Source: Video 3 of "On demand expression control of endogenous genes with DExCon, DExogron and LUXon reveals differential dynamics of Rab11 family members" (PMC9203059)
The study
The authors use CRISPR knock-in to place a doxycycline-inducible promoter (TRE3GS) and a fluorescent protein in front of endogenous genes of the Rab11 family, small GTPases of recycling endosomes, in human cancer cells. They call this DExCon.

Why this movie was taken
It is part of testing the tagged proteins in live cells given a known cargo. A human A2780 ovarian cancer cell carries both knock-ins and had doxycycline for 24 h to switch on expression. mNeonGreen-Rab11a is green, mCherry-Rab11b is red, and Alexa-647 transferrin (25 µg/ml), taken up by the cell, is blue. The same cell is shown five times, left to right: red and green overlaid, red alone, green alone, blue alone, and all three merged. Spinning disk confocal, 63x objective, one frame every 2.67 s, 5 min in total; no running clock. Scale bar 20 µm.

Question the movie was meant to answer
Where are Rab11a, Rab11b and transferrin in the cell, how do their signals move, and how do they relate to one another?

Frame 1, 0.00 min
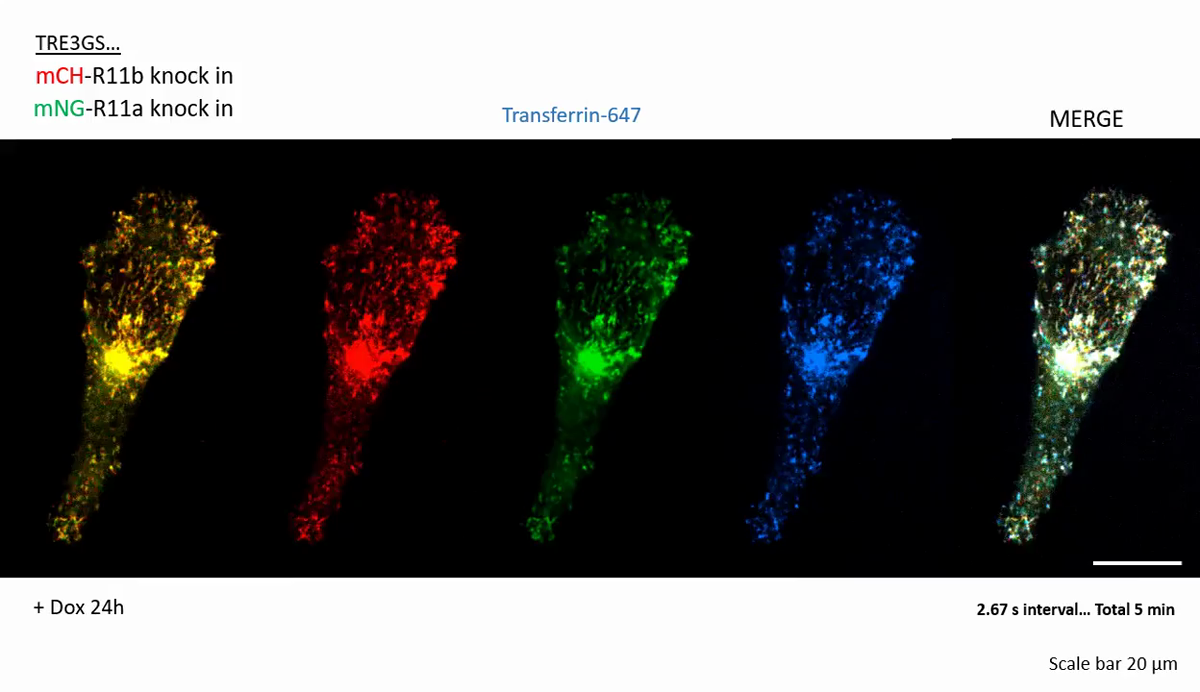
This A2780 cell is recycling its transferrin receptors. Receptors bind iron-loaded transferrin at the plasma membrane, enter through clathrin-coated pits and release the iron in acidic early endosomes. From other work, the iron-free transferrin, still receptor-bound, returns either by a fast route or through a pericentriolar recycling compartment. Rab11a and Rab11b, close paralogues, act on this slower route: when GTP-bound they recruit effectors that link membranes to motors and tethers, while GDI holds the inactive GDP-bound pool in the cytosol. The movie asks whether the two induced, tagged proteins share carriers and whether those carriers hold transferrin.

After 24 h of doxycycline, both Rab11s are expressed and largely membrane-bound. Both concentrate in one dense cluster where the broad part of the cell narrows, probably the recycling compartment around the centrosome, and transferrin fills the same place, so cargo has already reached it. Two compact lobes sit just off it toward the broad end. Puncta and short streaks fan from there into the broad end, probably along microtubules, with further puncta at the margins and tail tip. Many peripheral spots carry both Rab11s, but the mix varies, and some, mostly in the tail, are mainly transferrin, perhaps early endosomes. Fast carriers could also look separated if channels were captured in sequence. A smooth Rab11 haze, probably the cytosolic pool, fills the tail and the far front but spares a rounded zone in the broad end, which is probably the unlabelled nucleus.

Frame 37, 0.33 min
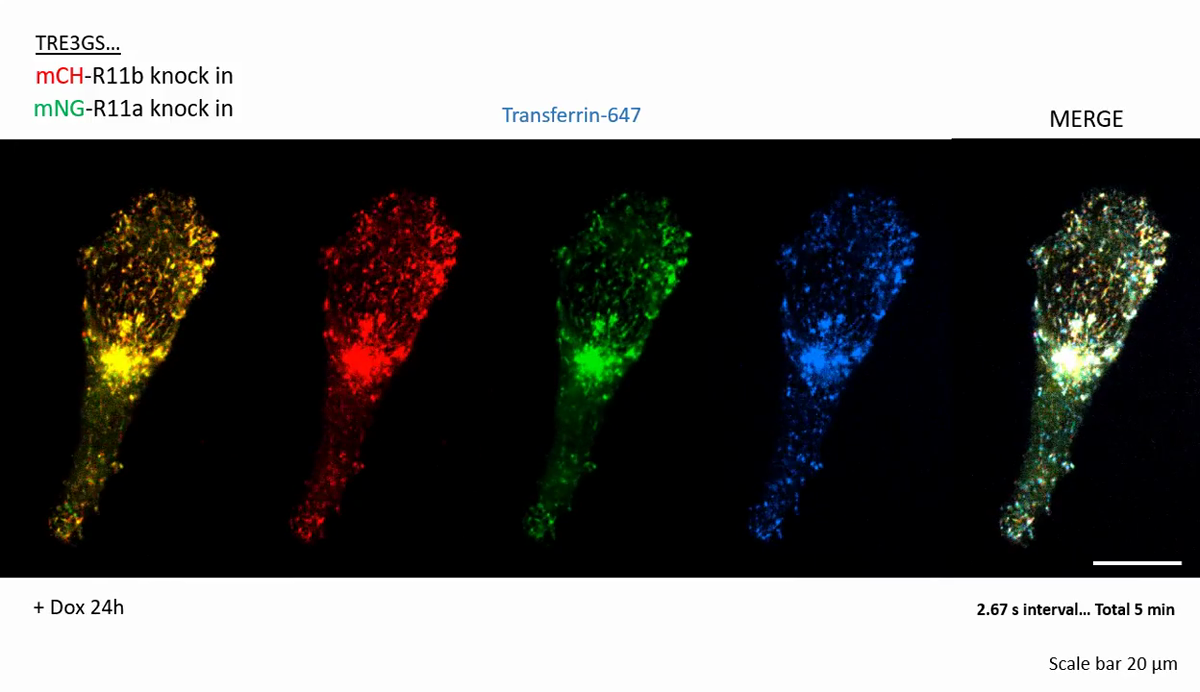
The recycling system is holding a steady state: its central compartment stays put while the carriers around it keep rearranging. Over 20 s the dense cluster, rich in both Rab11s and transferrin, neither moves nor visibly empties. The two lobes on its broad-end side change shape but stay in place, in the same way in all three signals, so the two Rab11s and cargo probably share these membranes.

In the broad end, only about half of the fine pattern of puncta and streaks survives the 20 s while the cell outline barely changes, so the vesicles are moving rather than the cell. Most spots shift little from one image to the next, so many carriers are pausing or moving slowly. Streaks still point toward the cluster, which fits motor transport along microtubules. Motors typically run at about 1 µm/s, so a fast carrier would cross 2-3 µm between images; I cannot assign individual runs as outward or inward. Puncta at the tail tip also regroup, with Rab11a, Rab11b and transferrin following a similar outline, which supports shared or closely associated carriers there.

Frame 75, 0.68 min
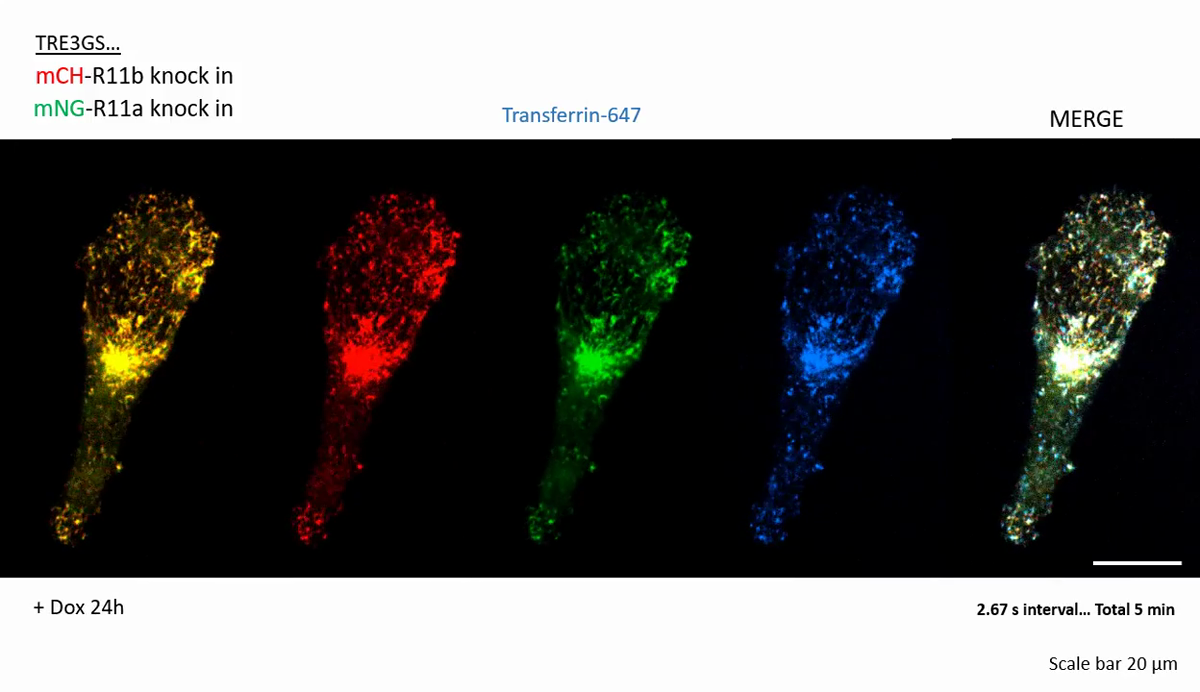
The recycling compartment is remodelling its edge while its core holds. Of the two lobes on its broad-end side, the smaller frays into thinner streaks over about 20 s, while the larger becomes ragged but stays in place. The cluster's flank toward one side margin becomes a more continuous band. Rab11a, Rab11b and transferrin follow these changes together, strengthening the case for shared membranes. Probably motors pull tubules and carriers from the lobes along microtubules; lobes merging back into the core or leaving the thin confocal section would look similar.

Along that same margin, farther into the broad end, puncta gather into a denser patch containing both Rab11s and transferrin. This builds over several frames, whereas individual puncta rearrange between one moment and the next. Carriers may be pausing there, perhaps tethered before fusion, but no fusion is resolved. At the tail's edge, a few neighbouring spots draw together into one compact spot with all three signals, which stays there, so some cargo-bearing membrane gathers and is then held.

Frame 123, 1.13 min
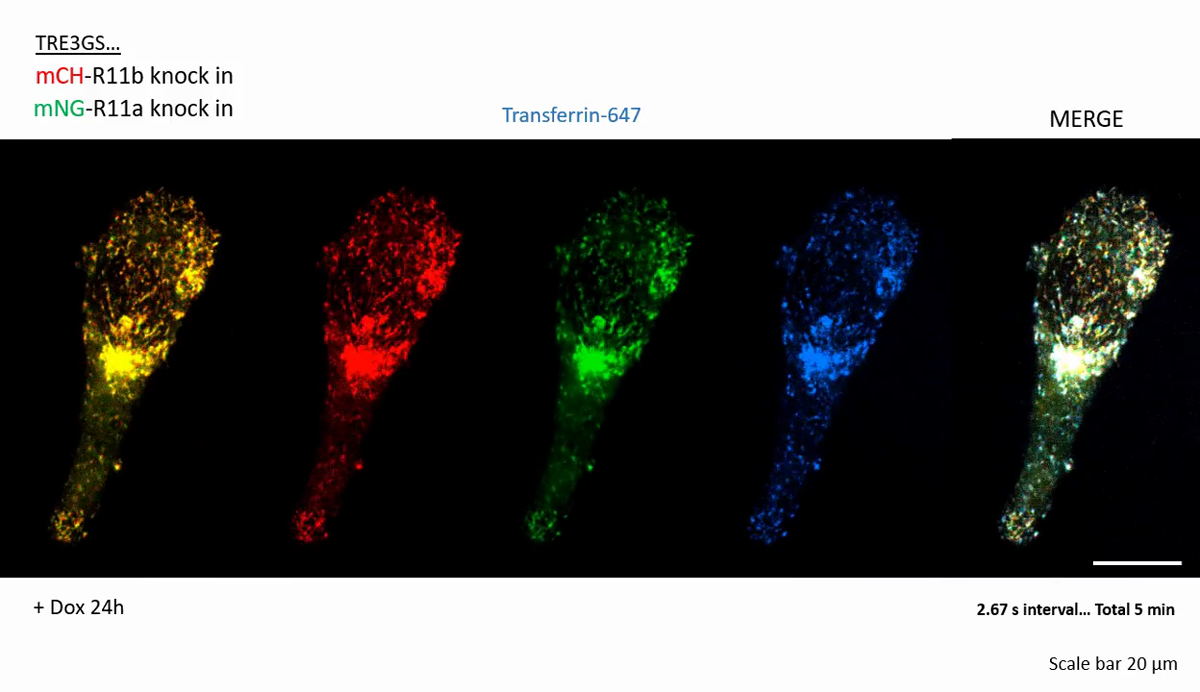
The recycling compartment's edge keeps remodelling around a stable core and one persistent lobe. The larger lobe, ragged at first, never leaves its place and rounds up again by the end, while its smaller neighbour is lost into streaks. Rab11a, Rab11b and transferrin stay together in the lobe, so membrane is not simply leaving this edge. Probably opposing microtubule motors stretch tubules outward and draw them back, and the rounding may include some merging, although movement into the confocal section could look similar. Longer streaks pointing toward the cluster also appear in the broad end, consistent with elongated carriers or rapid runs along microtubules.

The patch at the side margin persists and ends as a loop around a dimmer centre, with both Rab11s and transferrin following much the same outline. Carriers may be held around another structure or docking zone there, but the movie does not identify it. Its persistence while smaller puncta rearrange favours local retention over chance crowding. The tail-edge spot stays nearly fixed.

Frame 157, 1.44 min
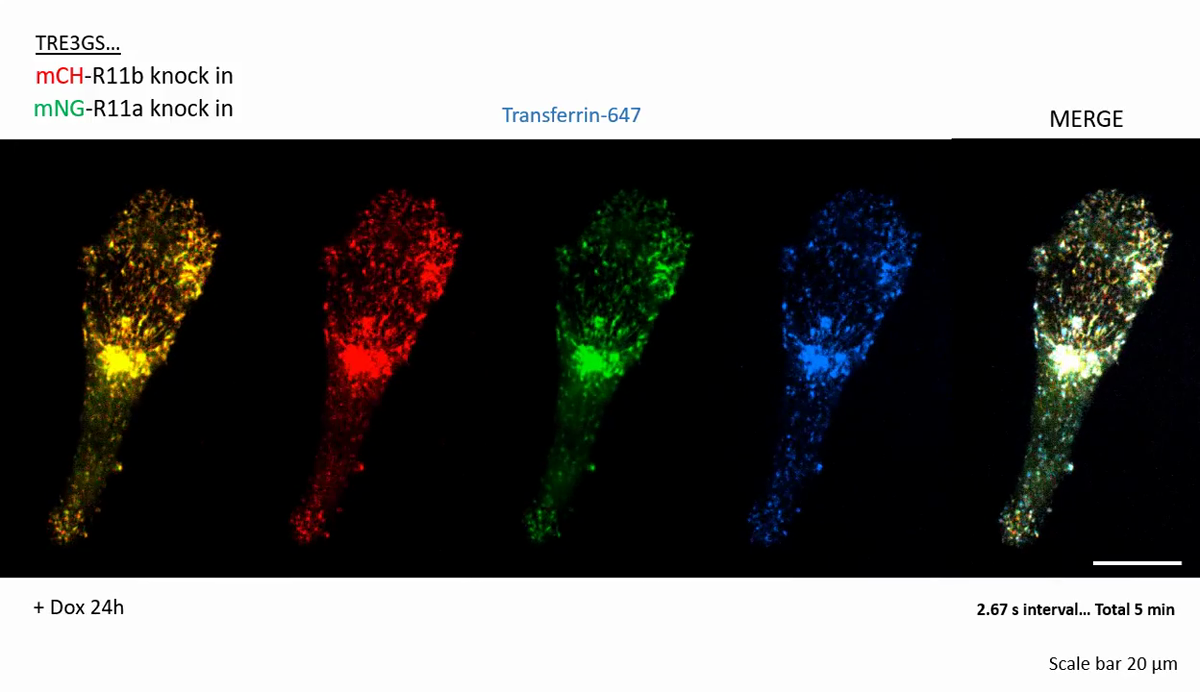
The recycling compartment is sending its edge out into a radial fan again while its core holds. The compact lobe just off the core shrinks but does not vanish, and thin streaks spread around it toward the broad end, clearest midway through the interval. Rab11a and Rab11b largely share these streaks and transferrin lies along the same fan, so cargo-bearing membrane probably extends along microtubules that converge near the core. This fits the back-and-forth remodelling seen earlier, though net export cannot be judged without tracking carriers.

At the side margin, the loop stays recognisable at first, then opens into an irregular cluster of short pieces at the same site. Both Rab11s and transferrin remain there, so the site retains carriers while their arrangement turns over; a rigid ring around one fixed structure now looks less likely. At the tail tip, the rounded group of puncta becomes looser and extends a little up the tail, while the tail-edge spot barely moves.

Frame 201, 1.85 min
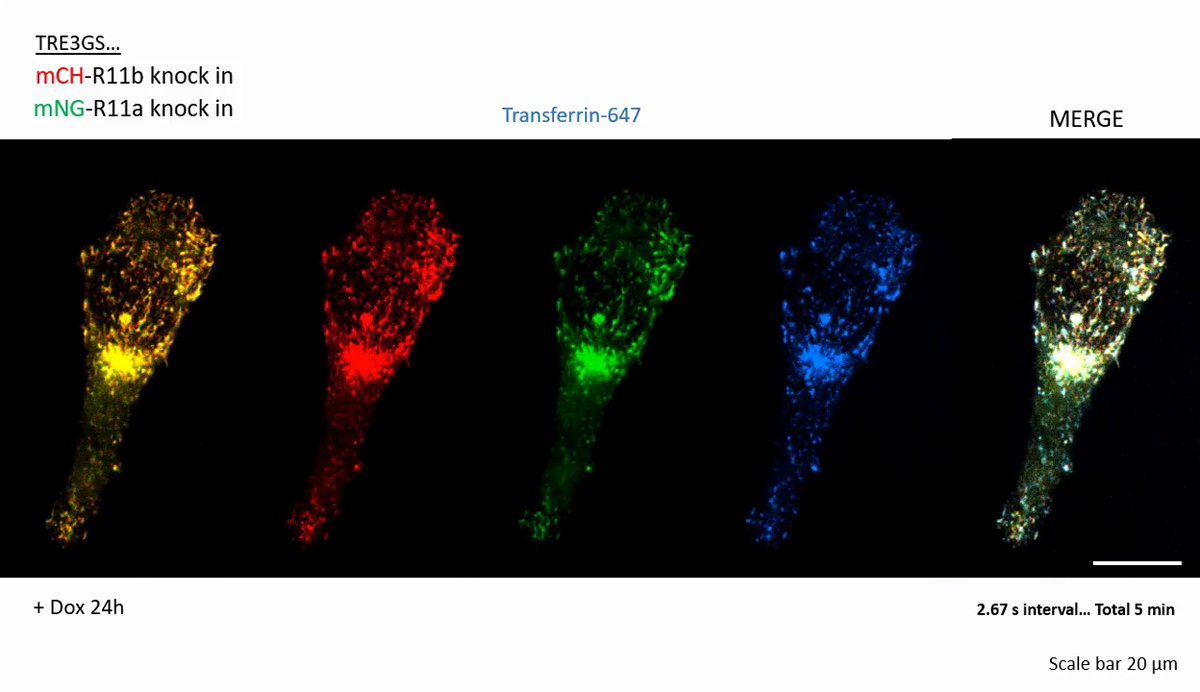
The recycling compartment keeps its centre but redistributes membrane around it. The lobe just off the core rounds up into a compact body, set apart by a clearer gap, and stays in place with Rab11a, Rab11b and transferrin. It has now outlasted several rearrangements of the surrounding streaks, so it is probably a semi-stable recycling endosome or tubule cluster rather than a passing carrier; a thin link to the core could lie outside the section.

The core's outline becomes more spiky, with short projections shared by both Rab11s and transferrin, as if tubules were being drawn out along converging microtubules. Farther into the broad end, longer, partly curved streaks run along the flanks. The zone between them still holds about as many puncta as before, although the smooth Rab11 haze is missing there. It is probably the nucleus, with some carriers passing around it and others above or below.

The side-margin site still retains all three signals as its pieces rearrange. The tail-tip puncta loosen further, while the tail-edge spot holds.

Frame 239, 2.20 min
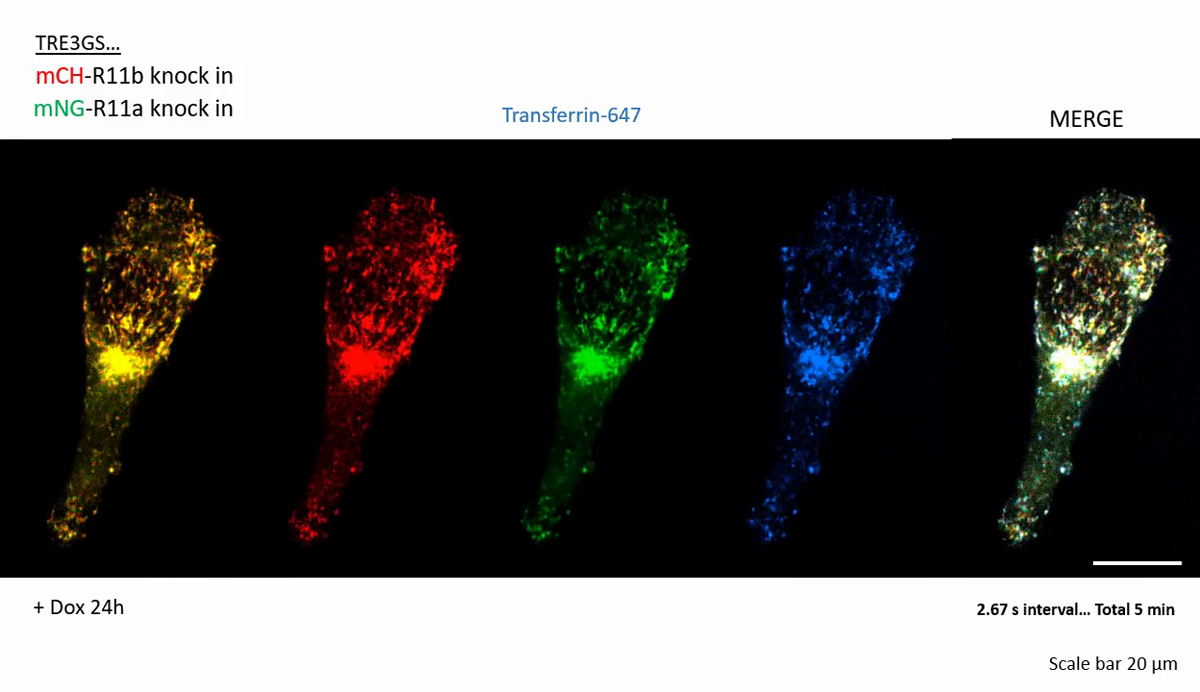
The recycling compartment loosens its satellite lobe while its core stays anchored. The lobe stays compact for most of the interval, then over the last 5 s or so becomes a ragged group of short pieces at the same place, with several streaks fanned beside it. Rab11a, Rab11b and transferrin all show this change, so cargo-bearing membrane has probably been drawn partly into tubules along microtubules, or the body has opened into the tubules that composed it. It remains the densest spot off the core, so it has changed shape without dispersing.

In the middle of the broad end, over the probable nucleus, Rab11-positive streaks are about as many as before and many still point toward the core, so carriers continue to pass above or below it. Transferrin is weaker in these streaks than at the margins; some may carry little cargo.

The side-margin site keeps all three signals in a looser arrangement, and the tail-edge spot holds.

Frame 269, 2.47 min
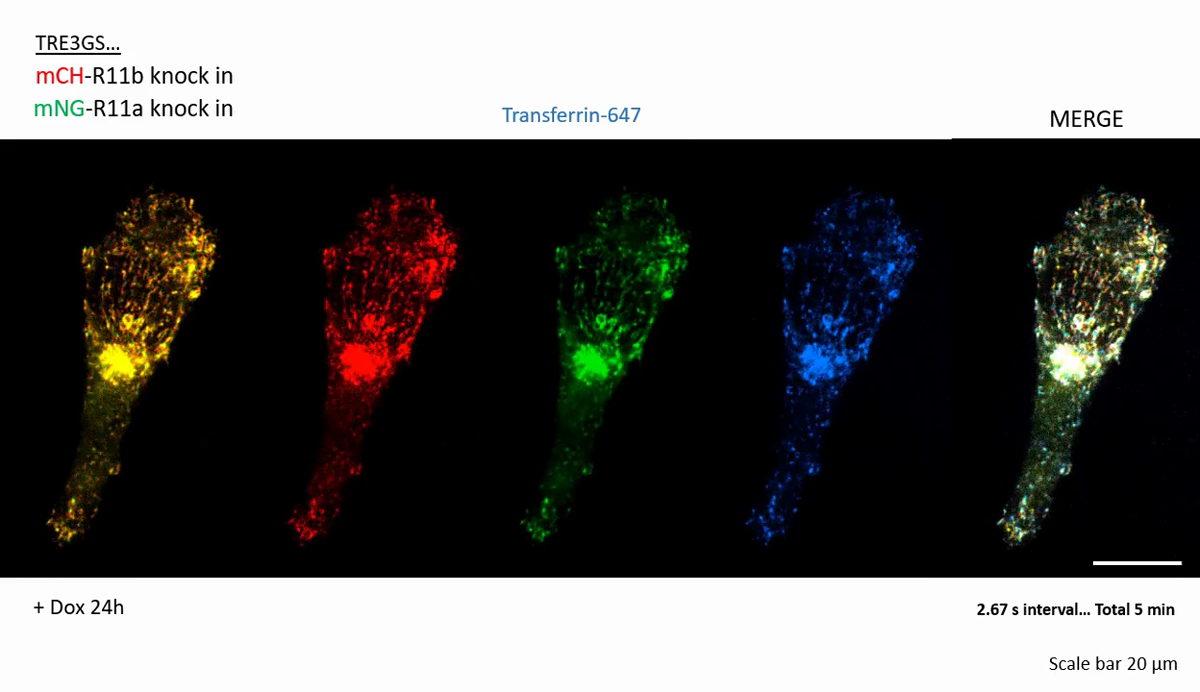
The recycling compartment has opened its satellite lobe into a loop beside a stable core. The lobe remains a ragged, upright body among short streaks for most of the interval, then opens within about 5 s into a loop roughly 2-3 µm across with a dimmer centre. Rab11a and Rab11b outline it, and transferrin occupies the same place with a less distinct rim. The same lasting membrane body is therefore changing shape. The loop could be a curled tubule, clustered carriers or a swollen endosome with Rab11 and receptor-bound transferrin on its limiting membrane; the section cannot separate these.

In the broad end, Rab11-positive streaks become longer and more aligned, some forming near-continuous lines toward the core. Probably tubules or successive carriers follow the same microtubules, though direction is unclear. The side-margin site keeps both Rab11s and cargo. The tail-edge spot stays put but elongates and briefly looks split; its Rab11 signals weaken slightly more than its transferrin, so focus alone is a less likely cause.

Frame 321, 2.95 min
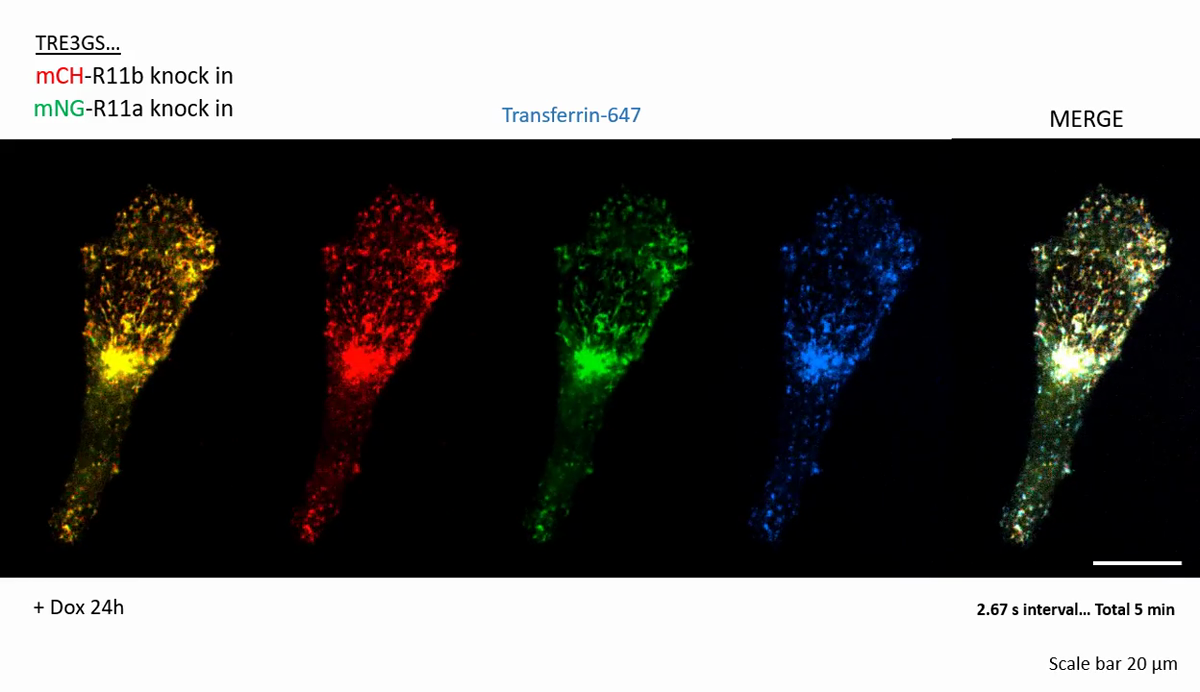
The recycling compartment folds and unfolds its satellite body in one place while the core stays anchored. The loop holds for about 5 s, thickens into an irregular, upright body for about 15 s, then opens again into a hook-shaped loop with a denser base, which remains at the end. Rab11a and Rab11b change together, and transferrin stays in the same area. Such repeated reshaping at one site favours a curled or branched tubule, or a tubule cluster, over a smoothly swollen endosome, though a tubulating vacuole remains possible.

A long, thin Rab11-positive line runs from beside this body into the broad end and keeps its place for most of the interval. That suggests a tubule, or a file of carriers, lying on one microtubule track; other lines there shorten into streaks and puncta. The side-margin site keeps all three signals and becomes more branched. The tail-edge spot stays put, but its Rab11a and Rab11b fade toward the end while transferrin fades less. Rab11 may be leaving this membrane, although focus could contribute.

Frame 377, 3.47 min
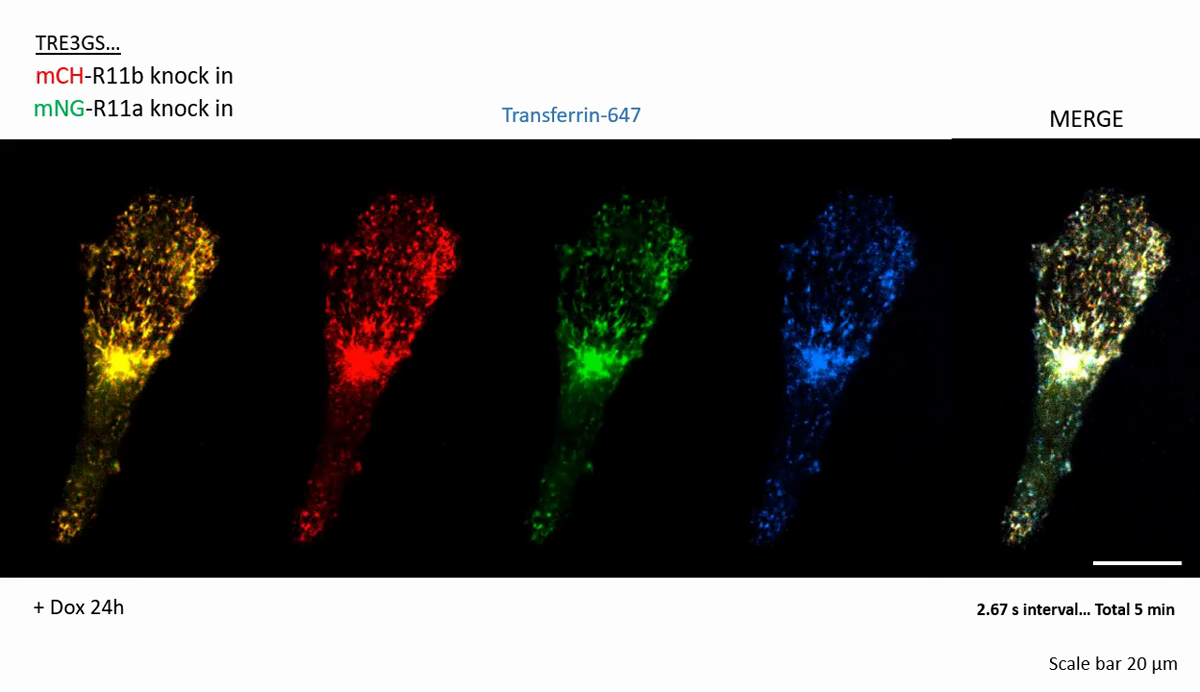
The recycling compartment unfolds its satellite body into a fan around the anchored core. The hooked loop shrinks within about 5-10 s to a small, irregular body, and short, thick streaks spread beside it on the broad-end side. The fan then persists, with its streaks rearranging, while the body stays among them, ragged and only slightly brighter than its neighbours. Rab11a and Rab11b share most of this zone and transferrin fills it, so cargo-bearing tubules have probably been drawn out along converging microtubules from a site that is kept. The reshaping looks irregular, not like a regular pulse.

On the flank facing the side margin, the core ends with a spiky arm carrying all three signals, perhaps bundled tubules. Farther into the broad end, shorter streaks and puncta are spread more evenly. The side-margin site stretches into a longer band, still with both Rab11s and cargo, which suggests retention along a stretch of margin rather than at one point. The tail-edge spot stays in place but is dimmer and more spread, over a slight bulge of the cell edge.

